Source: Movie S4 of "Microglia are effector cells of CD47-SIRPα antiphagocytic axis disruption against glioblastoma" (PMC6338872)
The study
The authors graft human glioblastoma cells (T387) into the brains of immunodeficient NSG mice whose microglia and blood-derived macrophages carry different fluorescent colours, and test how these cells respond to an antibody (Hu5F9-G4) that blocks CD47, a surface protein on tumor cells.

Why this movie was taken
It is part of the live two-photon imaging through a cranial window in NSG-Ccr2 RFP/wt Cx3cr1 GFP/wt mice given anti-CD47. Green: microglia (Cx3cr1-GFP); red: macrophages (Ccr2-RFP); blue: tumor cells (EBFP2). One panel, described as a single-plane time series of 90 min. Movies S3 and S4 share a caption (a wider series and a close-up); this file shows a wide field, so which of the two it is remains unsure. The printed clock runs 0:00:00 to 0:02:59 over 180 frames, one second per frame, and may only count frames; 90 min would mean about 30 s per frame. Scale bar 50 µm.

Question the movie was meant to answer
How do microglia, macrophages and tumor cells move, change shape and interact over time during anti-CD47 treatment?

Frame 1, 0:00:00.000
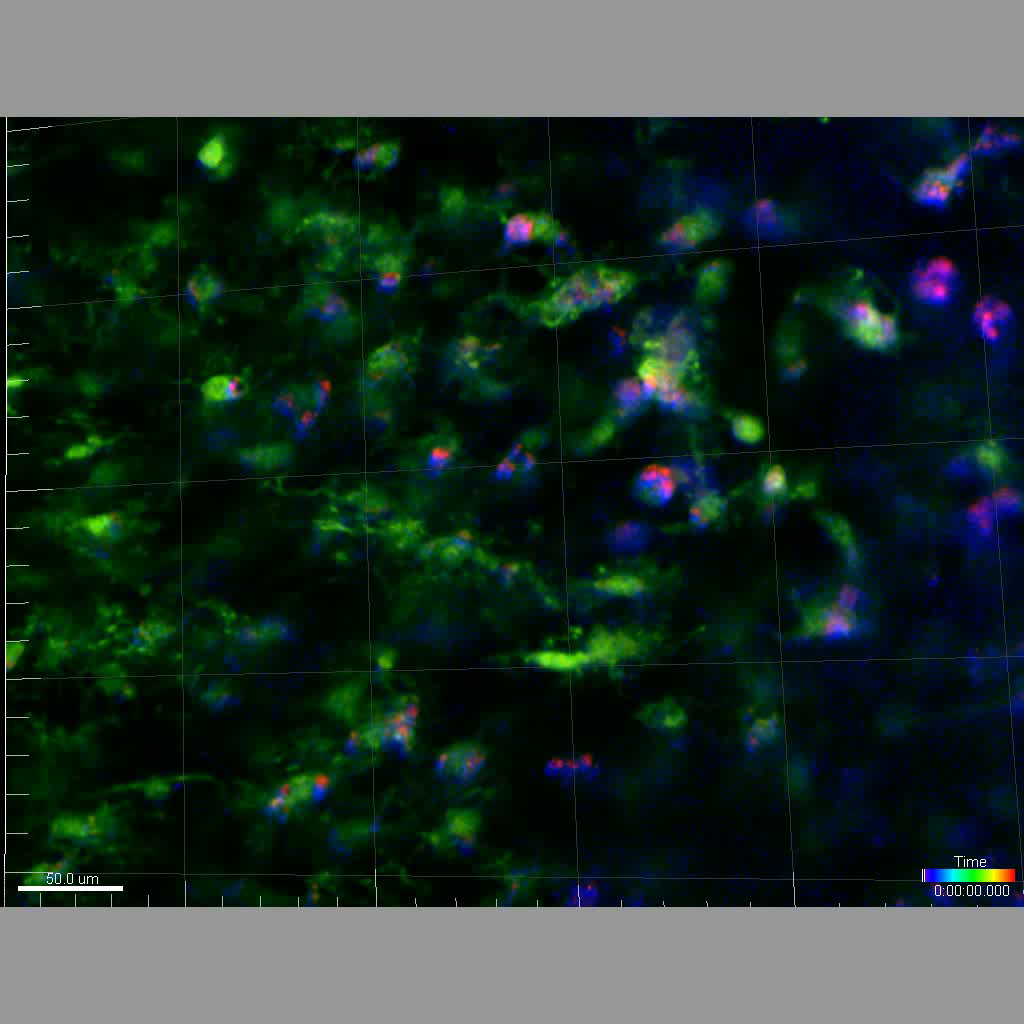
Brain-resident microglia (Cx3cr1-GFP) and monocyte-derived macrophages (Ccr2-RFP) share this tissue with human glioblastoma cells (EBFP2). Microglia normally survey the parenchyma with motile, branched processes, while Ccr2-positive monocytes enter from blood. Both carry SIRPα, and tumor CD47 binding it restrains engulfment through the phosphatases SHP-1 and SHP-2; the NOD-type SIRPα of NSG mice binds human CD47 strongly. Hu5F9-G4 blocks that brake, so the movie can probe which phagocytes move, contact or engulf tumor cells. With T and B cells absent, the response should be largely innate.

The tissue is already heavily occupied by phagocytes. On the side with little EBFP2, GFP cells keep fine, branched processes; nearer the diffuse EBFP2 signal, many are compact, elongated or curved around dark spaces that may be vessels or unlabelled cells. This suggests activation toward the tumor, though double-labelled cells could also be macrophages that have turned on Cx3cr1. A cluster about 40–50 µm across joins GFP, RFP and EBFP2, consistent with close contact or engulfment. Several rounded cells carry RFP and EBFP2 in grains, possibly macrophages holding tumor material, but autofluorescent lysosomes or spectral overlap could look the same. One frame cannot show uptake or movement.

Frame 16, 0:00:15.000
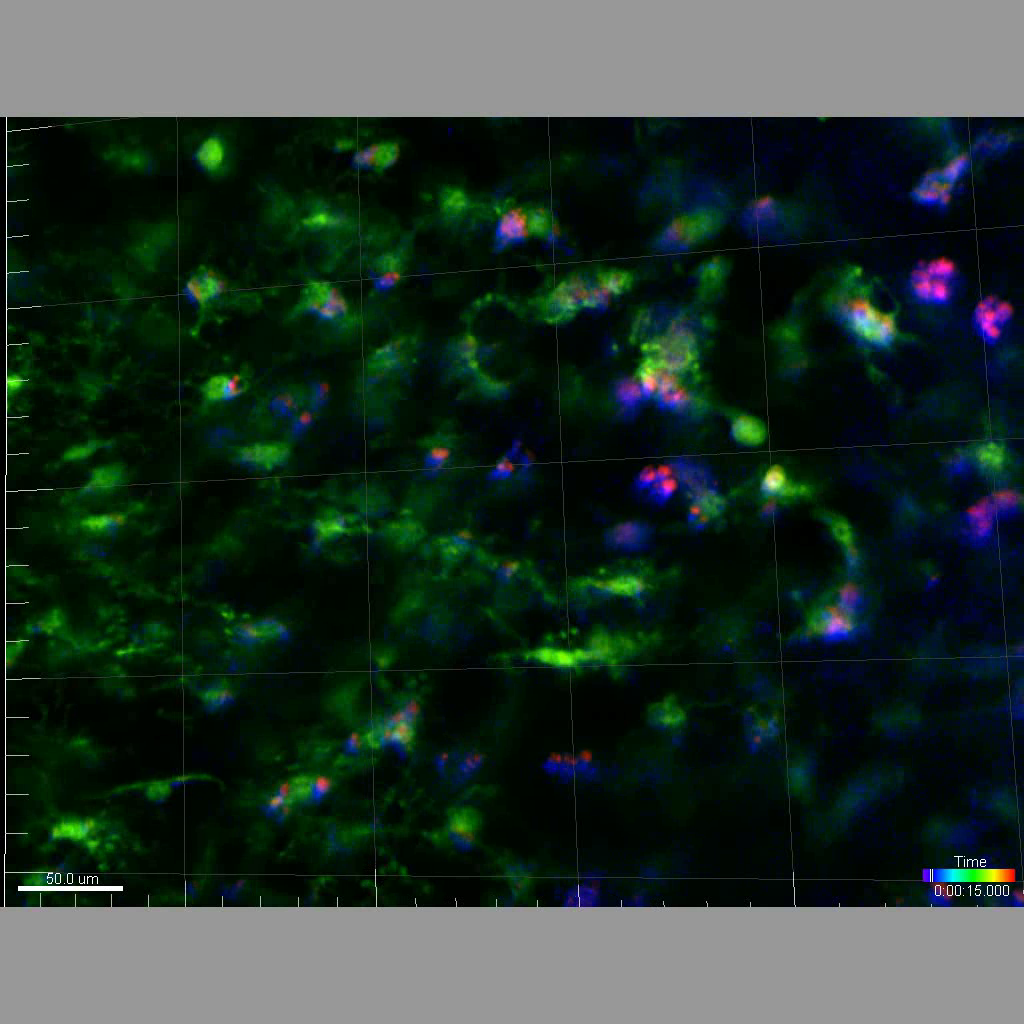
Most phagocytes hold their ground. Cell bodies carrying GFP, RFP or both stay within a few micrometres of where they began, including the grainy, rounded RFP/EBFP2 cells near the tumor. If each frame is about 30 s, this spans roughly 7–8 min, long enough for a fast-migrating macrophage to be displaced visibly, so these cells are probably settled in the tissue or anchored to what they contact.

Cells sharpen and fade gradually across the whole field, which points to a slow focal drift rather than coordinated activation. The slightly different depth shows GFP processes curving around a dark space about 25 by 45 µm, perhaps a vessel or unlabelled tumor cell. The GFP/RFP/EBFP2 cluster keeps its contacts, and a thin process links it to a rounded GFP body. RFP and EBFP2 resolve into discrete grains inside rounded cells, suggesting lysosomes or phagosomes, possibly autofluorescent. No new engulfment is evident.

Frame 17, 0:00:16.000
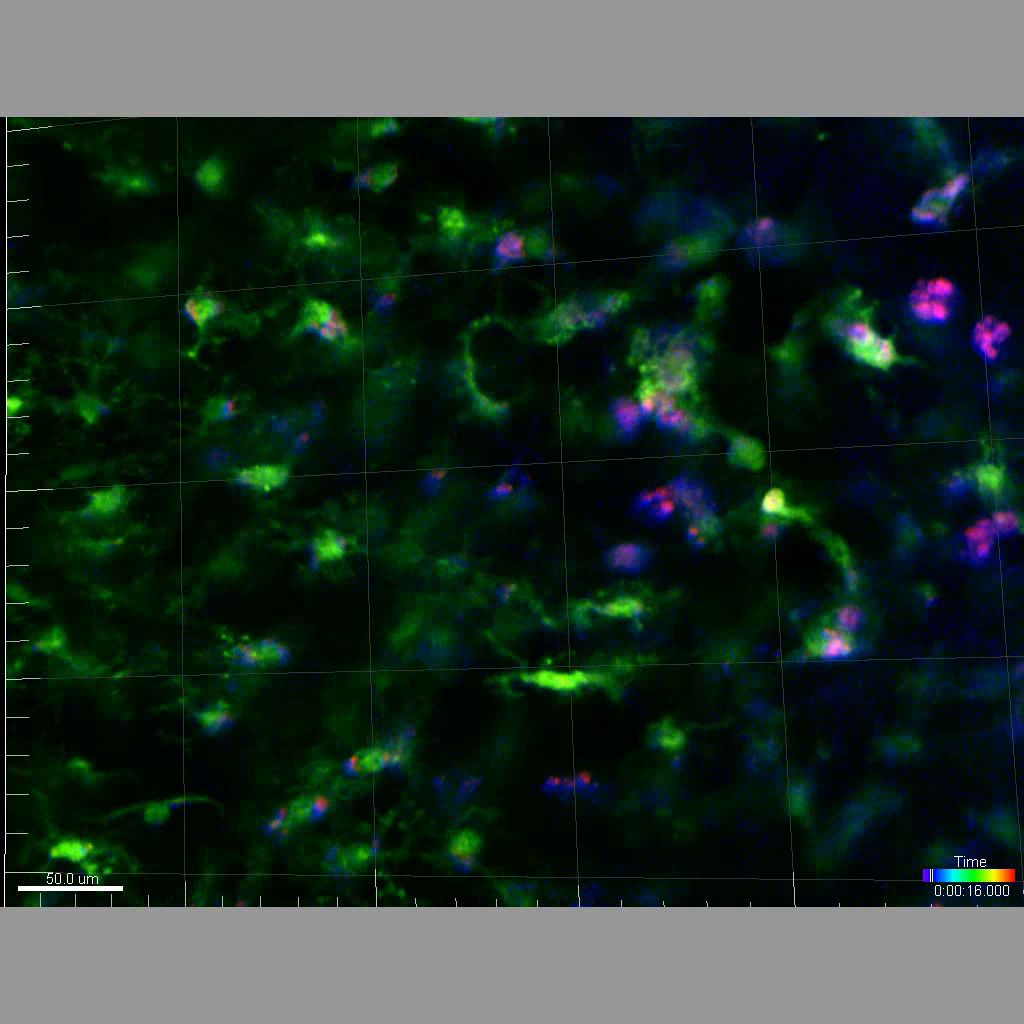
The phagocytes have not migrated. The whole tissue moves together by about 10 µm in one frame, and microglia, RFP/EBFP2 cells and tumor-side signal keep their spacing. Independent crawling would scatter these distances, so this is brain movement or repositioning, and the simultaneous changes in sharpness mean a slightly different depth is now sampled.

That new section helps with anatomy. A bright GFP/RFP body is joined by a curved GFP process, following the edge of a dark space, to a grainy RFP/EBFP2-bearing body. This could be one stretched phagocyte or two touching cells, perhaps lining a vessel. In a compact GFP cell nearer the tumor, RFP and EBFP2 had split to opposite edges in the frame before and now realign within GFP, so that split came from movement between channel exposures, not from cargo shifting. The realigned grains fit internal compartments such as phagolysosomes, though tumor material and lipofuscin-like autofluorescence remain indistinguishable. The large cluster keeps its link to the rounded GFP body. Brightness changes here cannot be read as uptake or activation.

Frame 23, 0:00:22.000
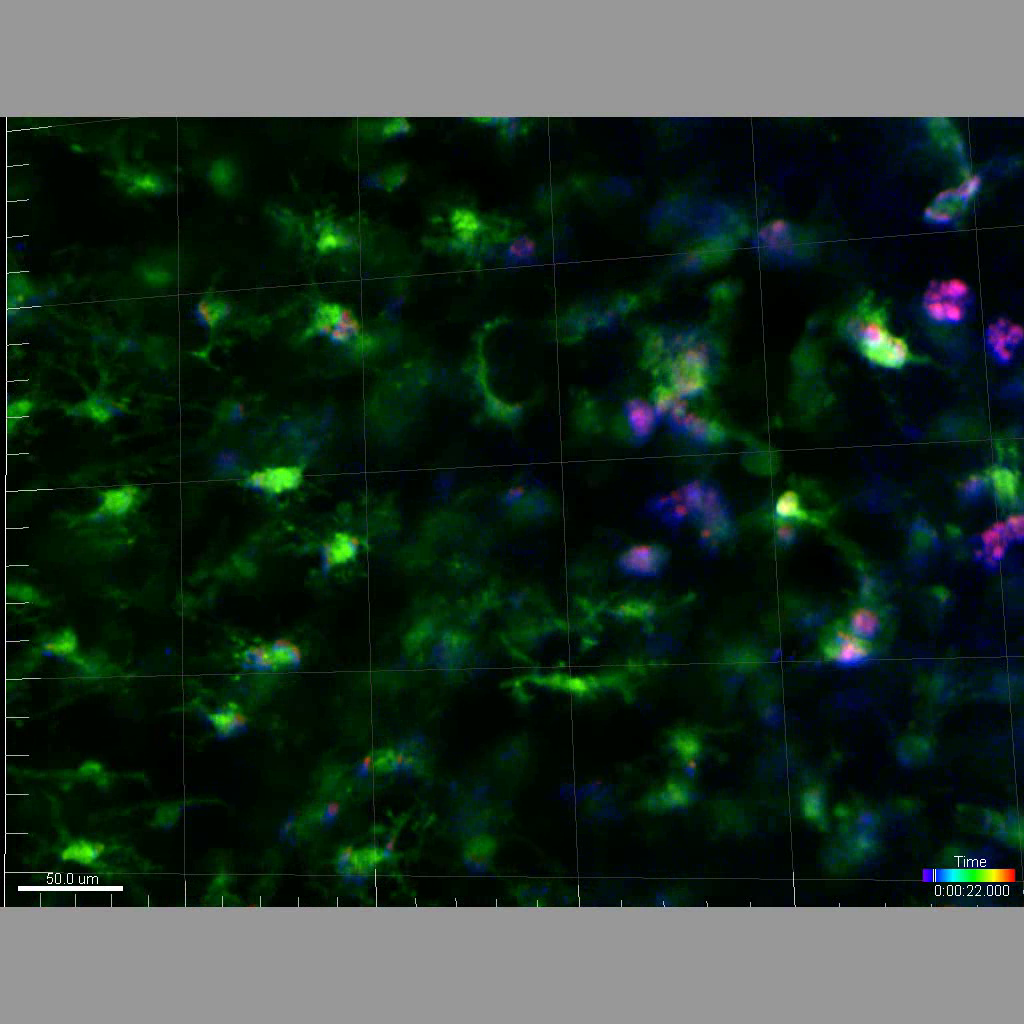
The phagocytes stay in place while the tissue drifts together by about 6 µm and a slightly different depth comes into view. Grainy RFP/EBFP2 cells keep their shape and spacing, so over what may be 3 min they show neither crawling nor new uptake.

The new depth makes several microglia on the low-tumor side look more ramified. One shows fine branches radiating from a small soma, and the bright elongated GFP cell beside the central dark area now reveals side processes. Many neighbours change in the same step, so this is more likely existing arbor entering the plane than growth. It also means some cells that looked compact were only partly sectioned, so the earlier suggestion of activation from shape needs caution.

In the compact GFP cell near the tumor, RFP/EBFP2 grains remain within GFP cytoplasm at this depth, further favouring internal compartments. The middle of the curved process and the rounded GFP body fade while their neighbours stay bright, as expected if they lie at another depth; detachment is not shown.

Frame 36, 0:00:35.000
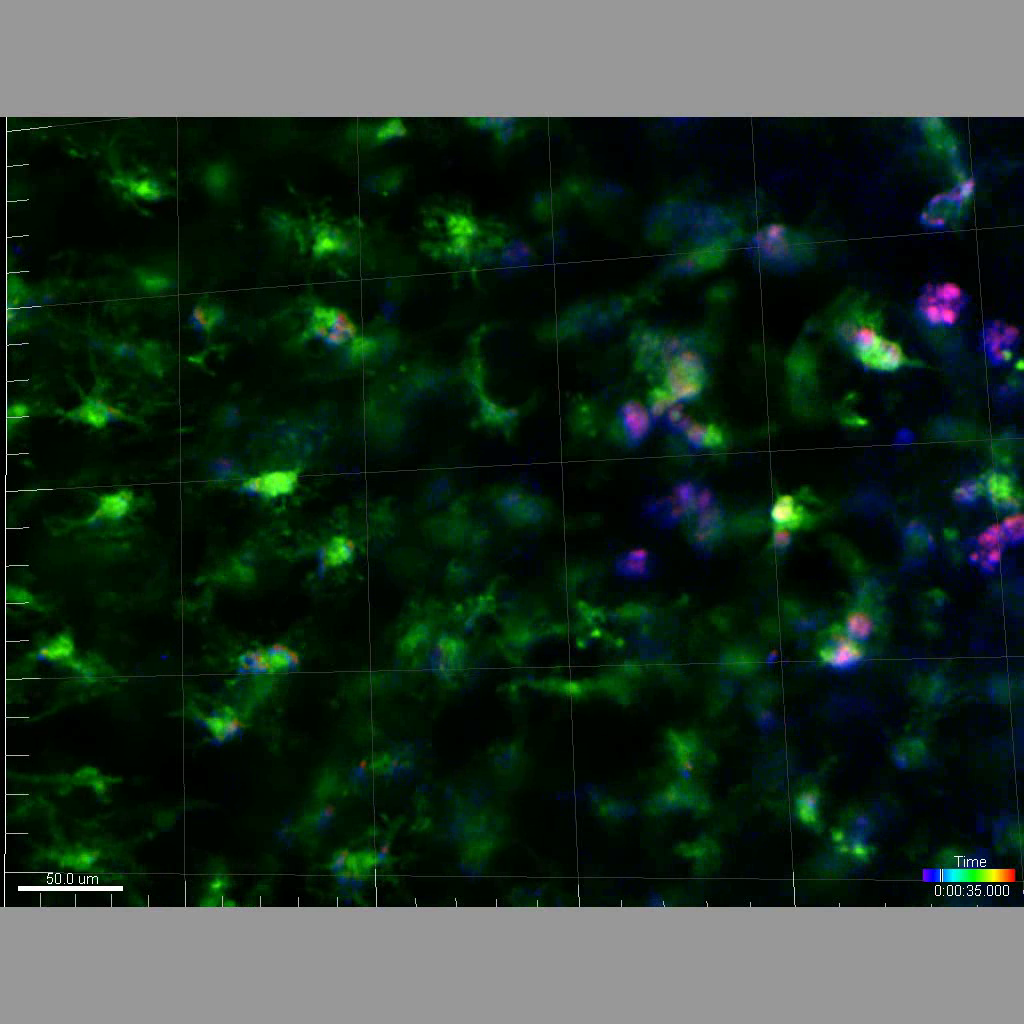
The phagocytes still hold their positions over what may be 6-7 min, moving together by only about 3 µm, as the plane settles at a slightly different depth. Grainy RFP/EBFP2 cells keep their spacing. One near the large cluster looks smaller, but microglial arbors sharpen or fade elsewhere at the same time, so it is probably cut nearer its edge rather than shrinking or being digested.

The new depth shows a GFP-rich end on the large cluster, beside RFP/EBFP2 grains, where the process to the now-lost rounded GFP body began. This suggests a microglia-like cell is part of the cluster. The bright GFP/RFP body now has a broad, ruffled GFP margin of its own while the curved process dims, which leans toward two touching cells rather than one stretched phagocyte.

Late in the interval, a small branched GFP structure appears beside the dark space below the compact GFP cell. It could be a microglial process extending, but another GFP spot appears at about the same time, so entry into the plane is equally plausible. No engulfment is shown.

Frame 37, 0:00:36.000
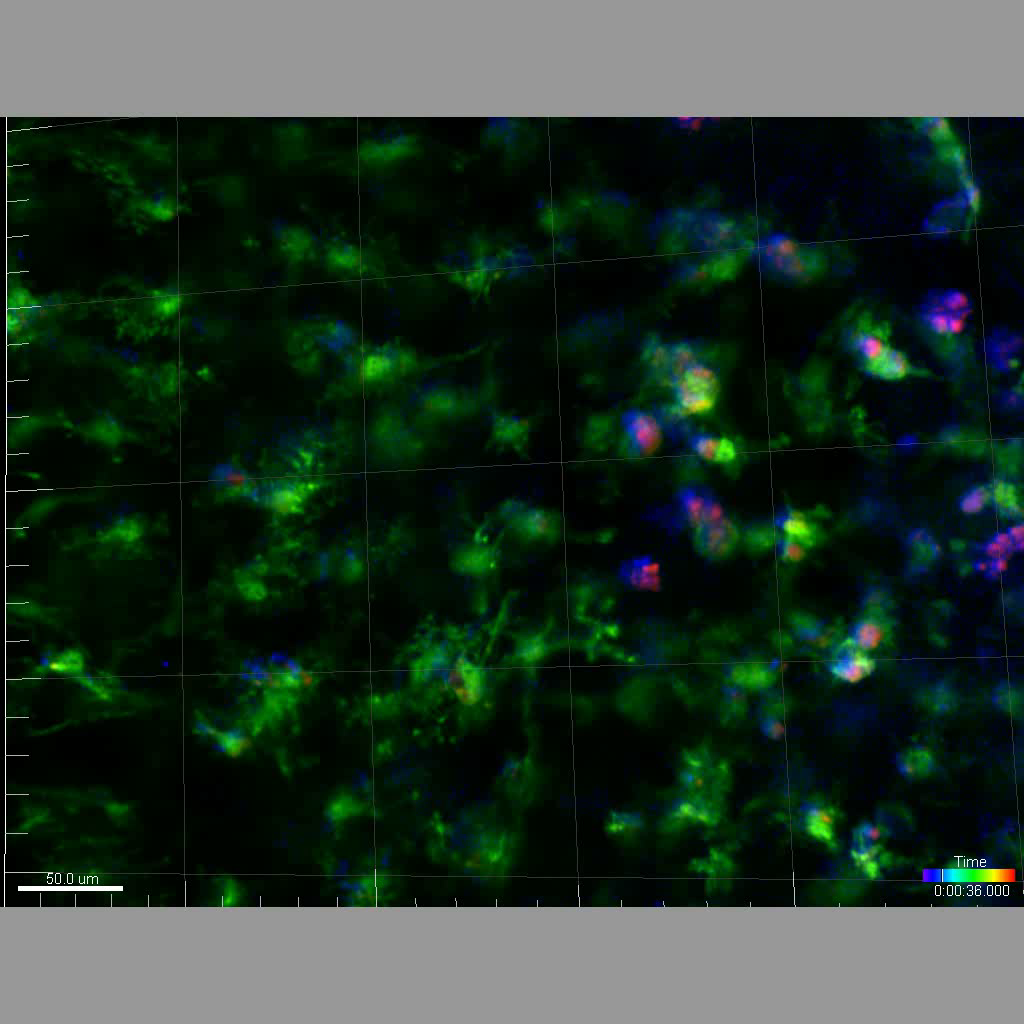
The tissue jolts again in a single frame, by about 7-8 µm near the tumor and more, roughly 11-17 µm, across parts of the low-tumor side, so the phagocytes are being carried rather than migrating; the uneven shift fits brain movement during the scan. EBFP2 now lies to the same side of RFP in many grainy cells, in line with the shift. This suggests movement between channel exposures, not tumor material being sorted within cells.

The new depth misses many microglial bodies on the low-tumor side but cuts their arbors. The bright elongated GFP cell now shows a feathery fringe, and a neighbour carrying RFP grains inside GFP cytoplasm sits in a mesh of fine processes. Such arbors are probably existing structure, since several appear at once. The curved process around the dark space vanishes except for a small spiky body at its base, too abruptly for retraction.

The GFP-rich end of the large cluster now looks like a separate body with its own RFP-bearing compartment, so my earlier reading of it as part of the cluster needs softening: these may be closely apposed phagocytes. No uptake is shown.

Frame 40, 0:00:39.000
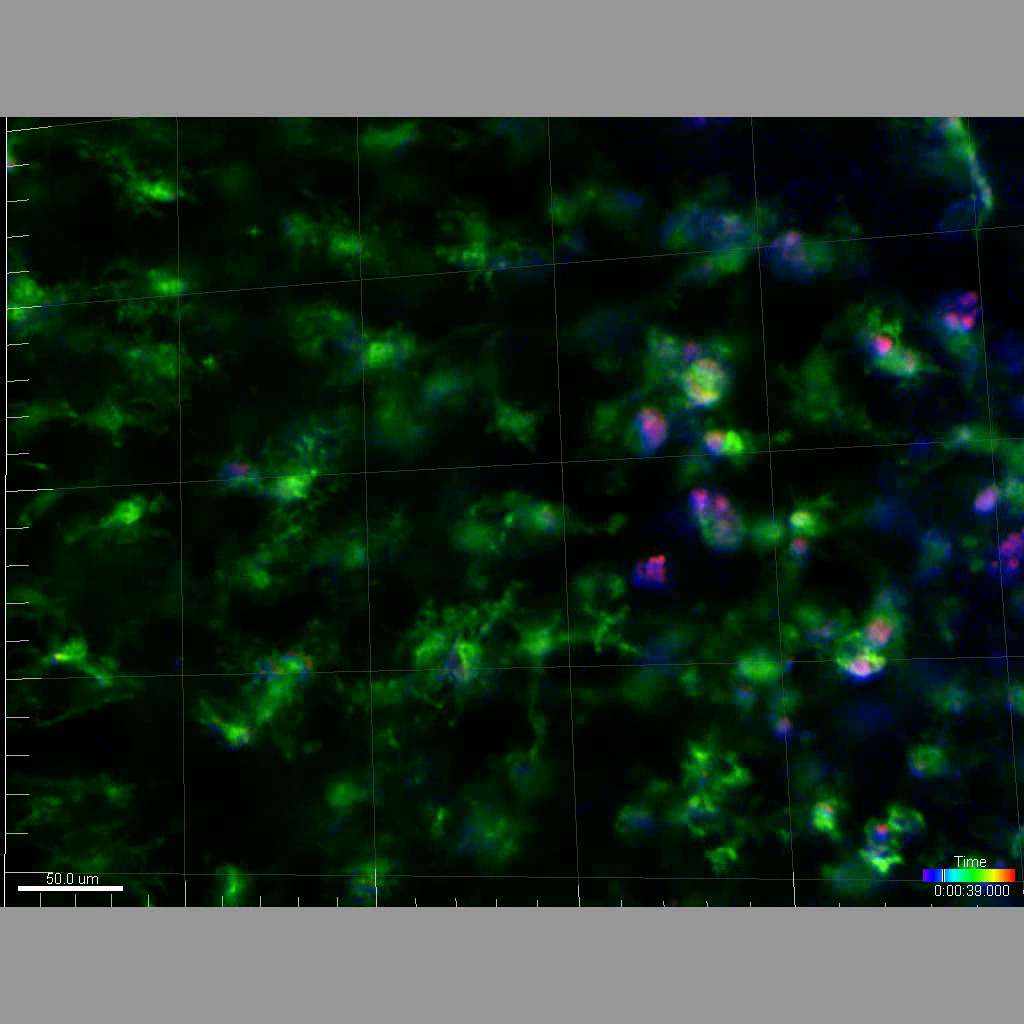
The phagocytes still show no migration. They settle after the last jolt, most of it in one frame, with cells on the low-tumor side carried back about 7-10 µm and grainy cells near the tumor about 4-5 µm. Such smooth regional variation suggests brain movement during the scan rather than crawling.

EBFP2 and RFP now overlap better in several grainy cells, supporting my reading that their earlier offset was motion between channels. The overlap itself still cannot separate ingested tumor material from autofluorescence.

The new section is informative near the tumor. One GFP cell shows a nearly complete rim around a paler centre, with RFP/EBFP2 material at its base and a rounded RFP-bearing body against it. This looks more like a large vacuole or an enclosed unlabelled cell than an open phagocytic cup, and no cargo moves into it. Further down, a diffuse GFP cell resolves into ruffled lobes, probably by entering the plane. The branched GFP strand beneath the compact GFP cell breaks up and fades. A different branched arbor, beside the central dark area, lies below a grainy RFP/EBFP2 cell and joins a neighbouring microglial body; it was already faintly present, so fresh extension is not shown.

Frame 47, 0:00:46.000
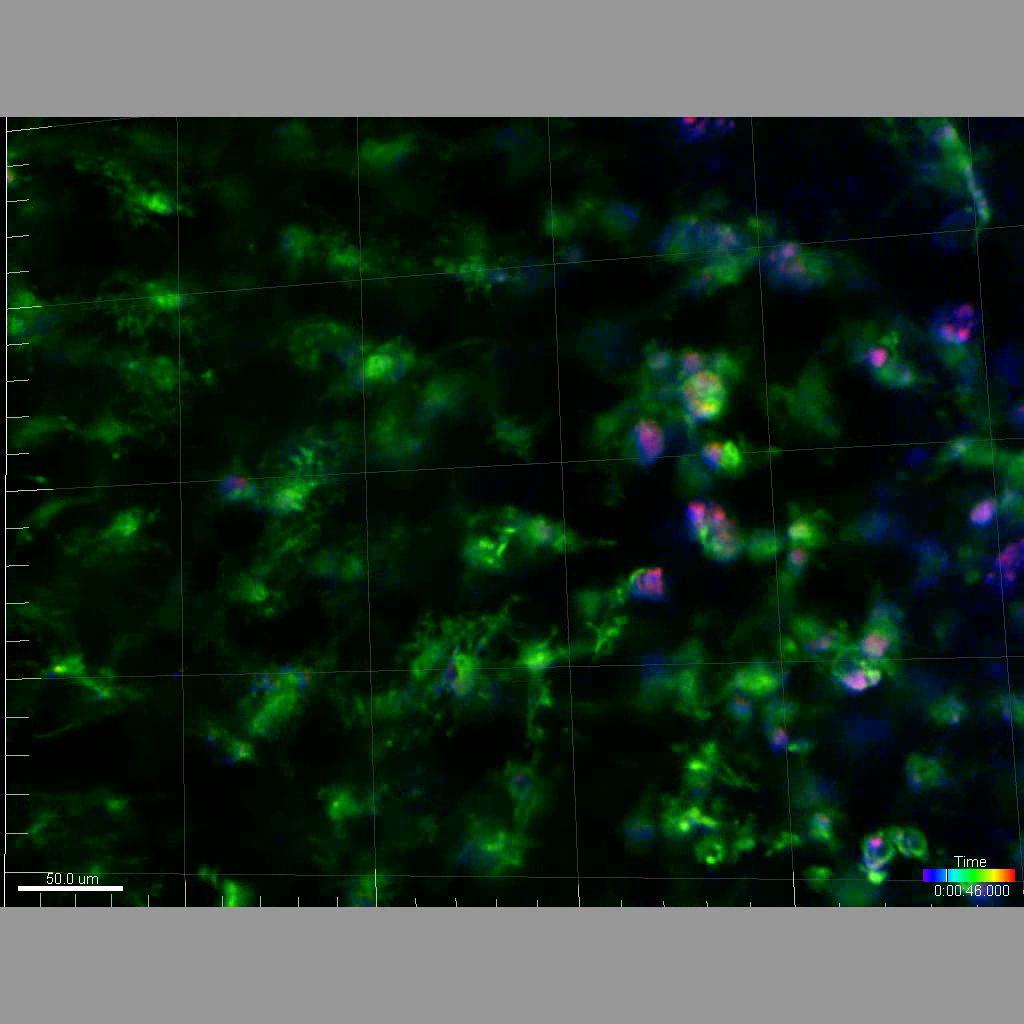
A GFP process comes to lie along the edge of a grainy RFP/EBFP2 cell, the best candidate so far for cell-driven movement. A lobe brightens between that cell and a faint, rounded GFP body, then lengthens over about 10 µm within three or four frames until it follows the cell's near edge. The branched arbor beneath it keeps its place and the grainy cell stays put. Most of the field hardly changes meanwhile, so a general focal shift explains it poorly. At about 30 s per frame the tip gains 5 µm/min or more, faster than the 1.6-2.6 µm/min measured for microglial processes heading to laser damage [PMC6513965], so part of the arm may have tilted into the plane. It could be surveillance or early phagocytic contact; the target's identity is uncertain, and no uptake is shown.

Nearer the tumor, lobes of a diffuse GFP cell rearrange from frame to frame, opening and closing small loops, while the compact cell beside it barely changes. This fits actin-driven ruffling. The rimmed cell keeps its paler centre, favouring a vacuole over a closing cup, and dims as the tissue shifts about 4 µm in the last step. Two neighbouring GFP cells also keep hollow rims, one with RFP/EBFP2 material.

